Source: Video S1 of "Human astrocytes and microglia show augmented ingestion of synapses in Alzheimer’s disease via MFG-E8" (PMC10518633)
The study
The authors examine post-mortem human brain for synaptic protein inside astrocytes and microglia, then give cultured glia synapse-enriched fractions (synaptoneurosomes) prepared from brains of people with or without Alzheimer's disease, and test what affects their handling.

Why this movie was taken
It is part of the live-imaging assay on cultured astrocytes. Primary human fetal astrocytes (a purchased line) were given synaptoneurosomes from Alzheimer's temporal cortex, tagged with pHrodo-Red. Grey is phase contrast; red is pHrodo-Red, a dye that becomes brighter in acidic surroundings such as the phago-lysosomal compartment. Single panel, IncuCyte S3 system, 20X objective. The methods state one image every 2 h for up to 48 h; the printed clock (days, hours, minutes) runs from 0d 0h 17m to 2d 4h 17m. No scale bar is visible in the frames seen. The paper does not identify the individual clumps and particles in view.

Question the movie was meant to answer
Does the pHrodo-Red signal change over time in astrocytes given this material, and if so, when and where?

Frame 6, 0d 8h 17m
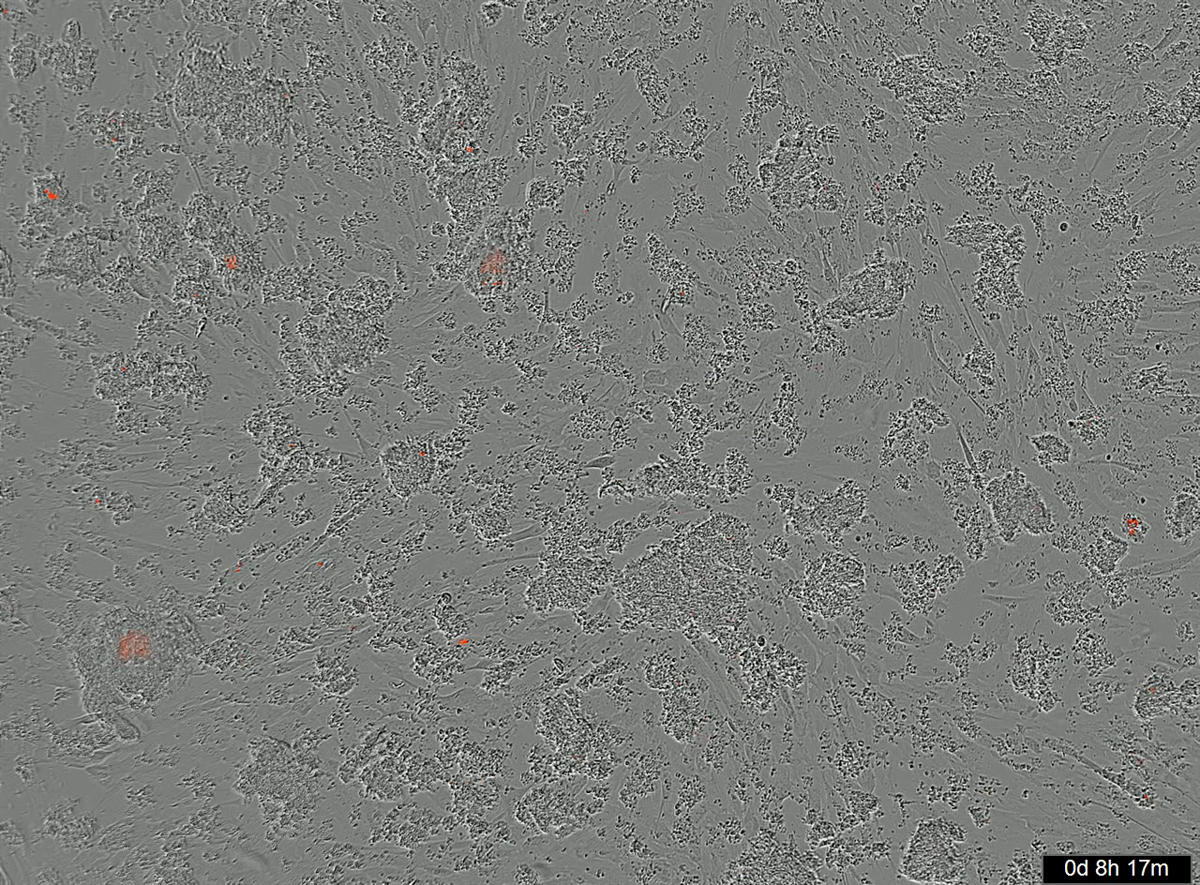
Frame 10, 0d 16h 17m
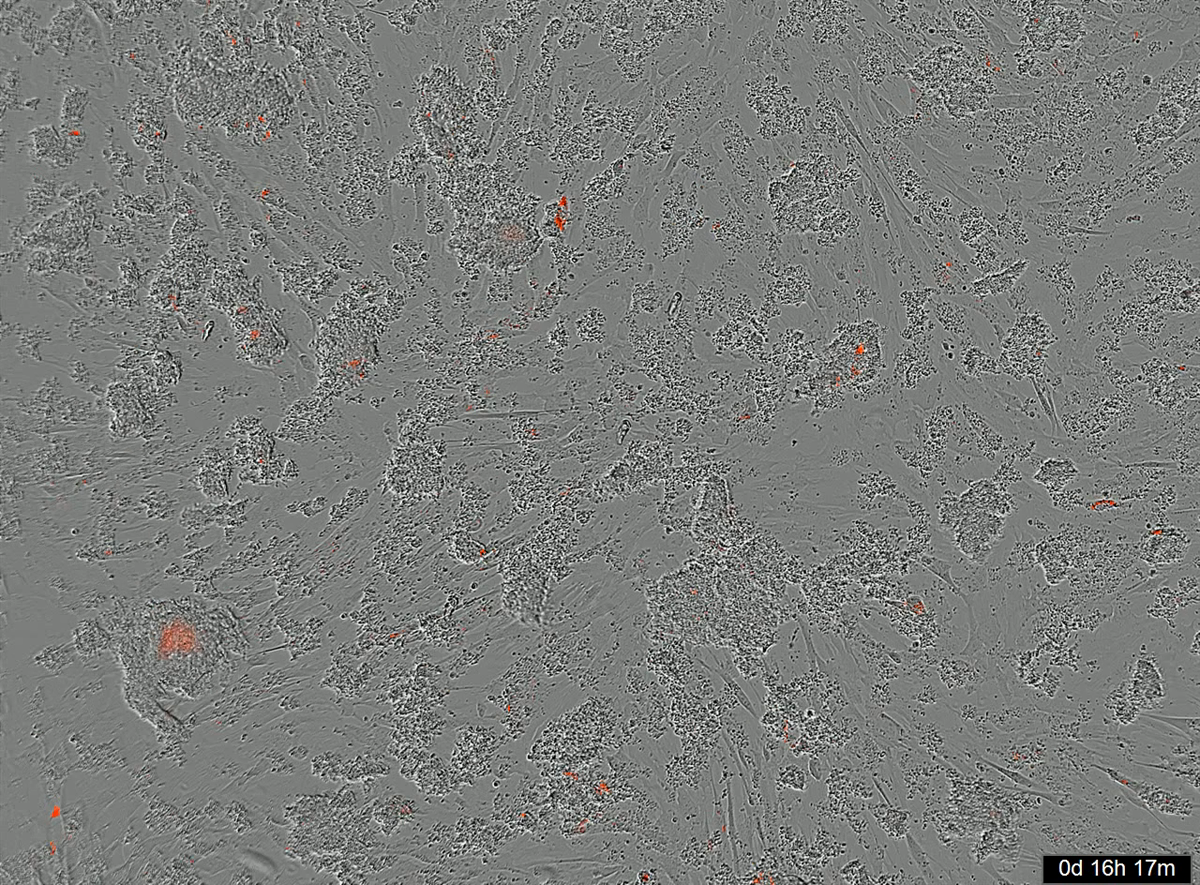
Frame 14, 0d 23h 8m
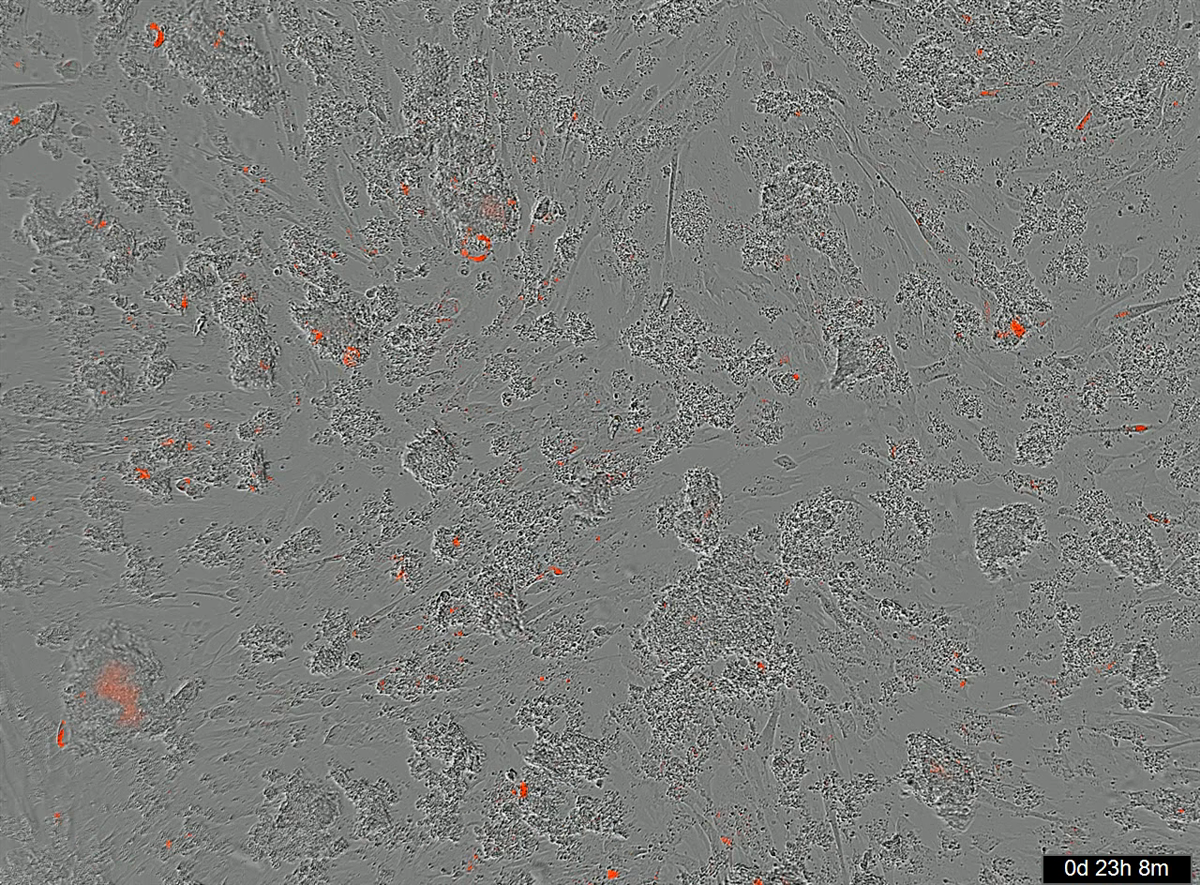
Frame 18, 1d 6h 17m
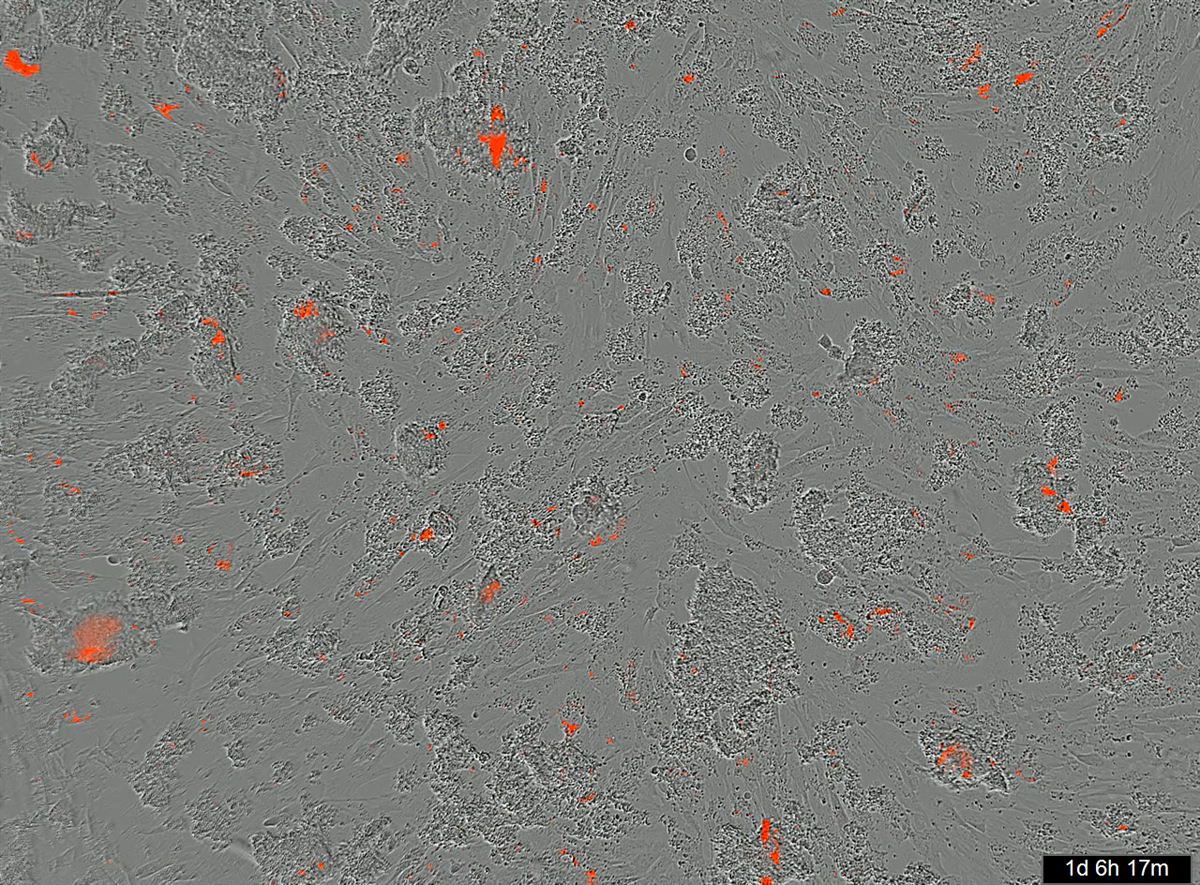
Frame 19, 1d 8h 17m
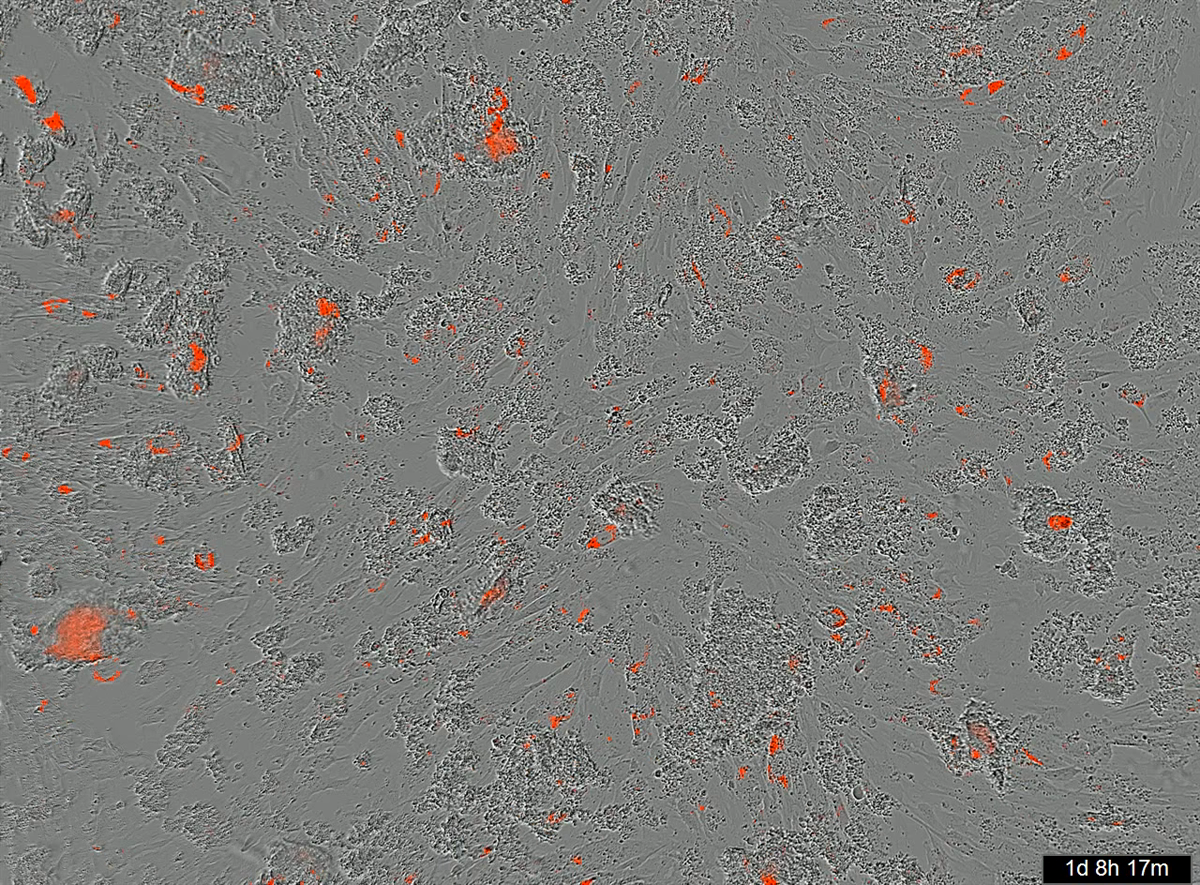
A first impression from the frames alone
The mound is mechanically reshaped but hardly acidified. Frames: the mound changes from a ragged, spread heap (8-20 h) to a more compact dome with a cleaner edge (38-52 h), yet shows only a few weak puncta, often near its margin, while nearby cells and smaller clumps light up. Inference: if the compaction is astrocyte traction, cells contact and pull the mound without moving much of it into acid. Contact and pulling would then not be enough. Fragment size, packing, poor labelling or different composition (for example vessel or amyloid-rich pieces) might be the limit. The notes record the low signal; the uncoupling from remodelling is the added point.

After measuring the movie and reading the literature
A large debris mound moves but stays dark
One large pile of brain-derived debris on cultured astrocytes is moved, merged and re-shaped for two days without measurably shrinking and gains less of the acid-sensing red signal than most neighbouring piles, but whether it carries the dye at all is untested.

The tests that would decide this finding are missing: whether the mound carries dye, and whether astrocytes pull on it. The one test that could be run, compaction, came out against it.

Synaptoneurosomes from Alzheimer brain reach the astrocytes partly as piles. The first reader saw the largest grainy pile tighten from a ragged heap into a dome while staying nearly free of red, and suggested that cells handle it without acidifying it.

The pile (1 of 1 tracked) is real and can be followed from 17 min to 52 h once stage jumps of 350-600 pixels are undone. It bridges to neighbours, joins a lower lobe at about 22-36 h and parts from it by about 46 h. In 16 hand-traced frames its core shows no trend: 11.8 thousand square pixels at 17 min, 12.3 at 8-20 h, 12.0 at 38-52 h. It was already compact at 17 min. Outlines that include the joined lobe do fall from about 20-26 to 12.5 thousand between frames 21 and 23; that loss of a lobe, with the view jumping at the same time, probably gave the impression of tightening.

The low signal is real late. In the last three distinct frames 0.2-0.7% of the pile is red against 4-8% of other clumps, at every cut-off tried. It is not unique: 9 of 73 to 17 of 71 clump pieces are as dim, and in the control-material film 41 of 102. Matched sites are few (2-5 per frame).

Why it is dim is untested. Two other large piles are red late, and piles of that look are red at 17 min and 2 h, so piles seem to differ from the start. But those piles look smoother and are not matched controls. Clump size and red are unrelated or weakly positive, yet some frames show small clumps redder, and the largest red pieces proved to be merged groups. A size or packing limit is therefore weakened, not excluded.

The paper plots whole-field signal only. Its Fig 4A Alzheimer still appears to show the red piles of this film, not the dark one. A cytochalasin still has piles and almost no red, consistent with the general rise needing active cells.

The nearest precedent, PMC3312890, shows astrocytes gathering and engulfing dead cells whose pHrodo label stays dark for three days. What is left as new is one possible further example, with dye content unproven: low interest.

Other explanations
Rivals overlap.
1) Poor labelling or different composition of this mound, about 40%. For: piles differ at 17 min-2 h. Against: the mound does gain about 1% red in frames 21-25, though this may be cells over or under it.
2) Size or packing limits uptake, about 30%. For: frame 30 is densest-looking mound with 0.8%; in frames 26 and 27 small pieces were redder than big ones (4.97 against 2.26%; 4.74 against 3.47%). Against: size-red rho 0.11-0.22 in main frames 18-30 (all p>0.06) and 0.29 (p=0.003) in S2 frame 30; S2 pieces of 13.2k and 15.2k px2 read 4.6 and 3.7%. Merged pieces weaken both sides.
3) First reader's uncoupling: labelled, handled by cells, not acidified, about 20%. For: precedent with dead cells (PMC3312890). Against: no compaction, no proof of pulling or of dye.
4) Stage jumps, focus and lobe merging as the source of the apparent compaction, about 80%; as the source of the low signal, about 10% (neighbours in the same frames are red, at every cut-off).

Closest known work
PMC3312890 (opened), nearest: astrocytes in mouse neural cultures adhere to, drag and engulf dead cells, and pHrodo-labelled corpses stayed non-red at 5 h and 3 days. Same: gathering without acid signal, same dye family. Differs: whole dead cells with internalisation shown. Left as new: at most, the same pattern for one synaptoneurosome pile, with dye content unproven.
PMC4865996 (abstract opening only): astrocytes described as extremely slow to degrade ingested material; amyloid-beta.
PMC12997214, PMC4813320 (abstracts only): microglia and macrophages use extracellular acid compartments on aggregates too large to ingest; would predict contact-edge red, not consistent here.
PMC10518633 (source, opened).

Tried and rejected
Frame comparison without correcting field jumps. Automatic mound outlines: merged or fragmented; a check also crashed at its picture, after the numbers printed. A check returned nothing, rerun as a check. Compaction trend: absent. Rim-only signal: inconsistent. Using the 18.7k and 18.8k px2 red pieces as size-matched piles: withdrawn, they are merged groups. Ruling out a size limit: withdrawn, only weakened. Threshold artefact for the low signal: rejected at four cut-offs.

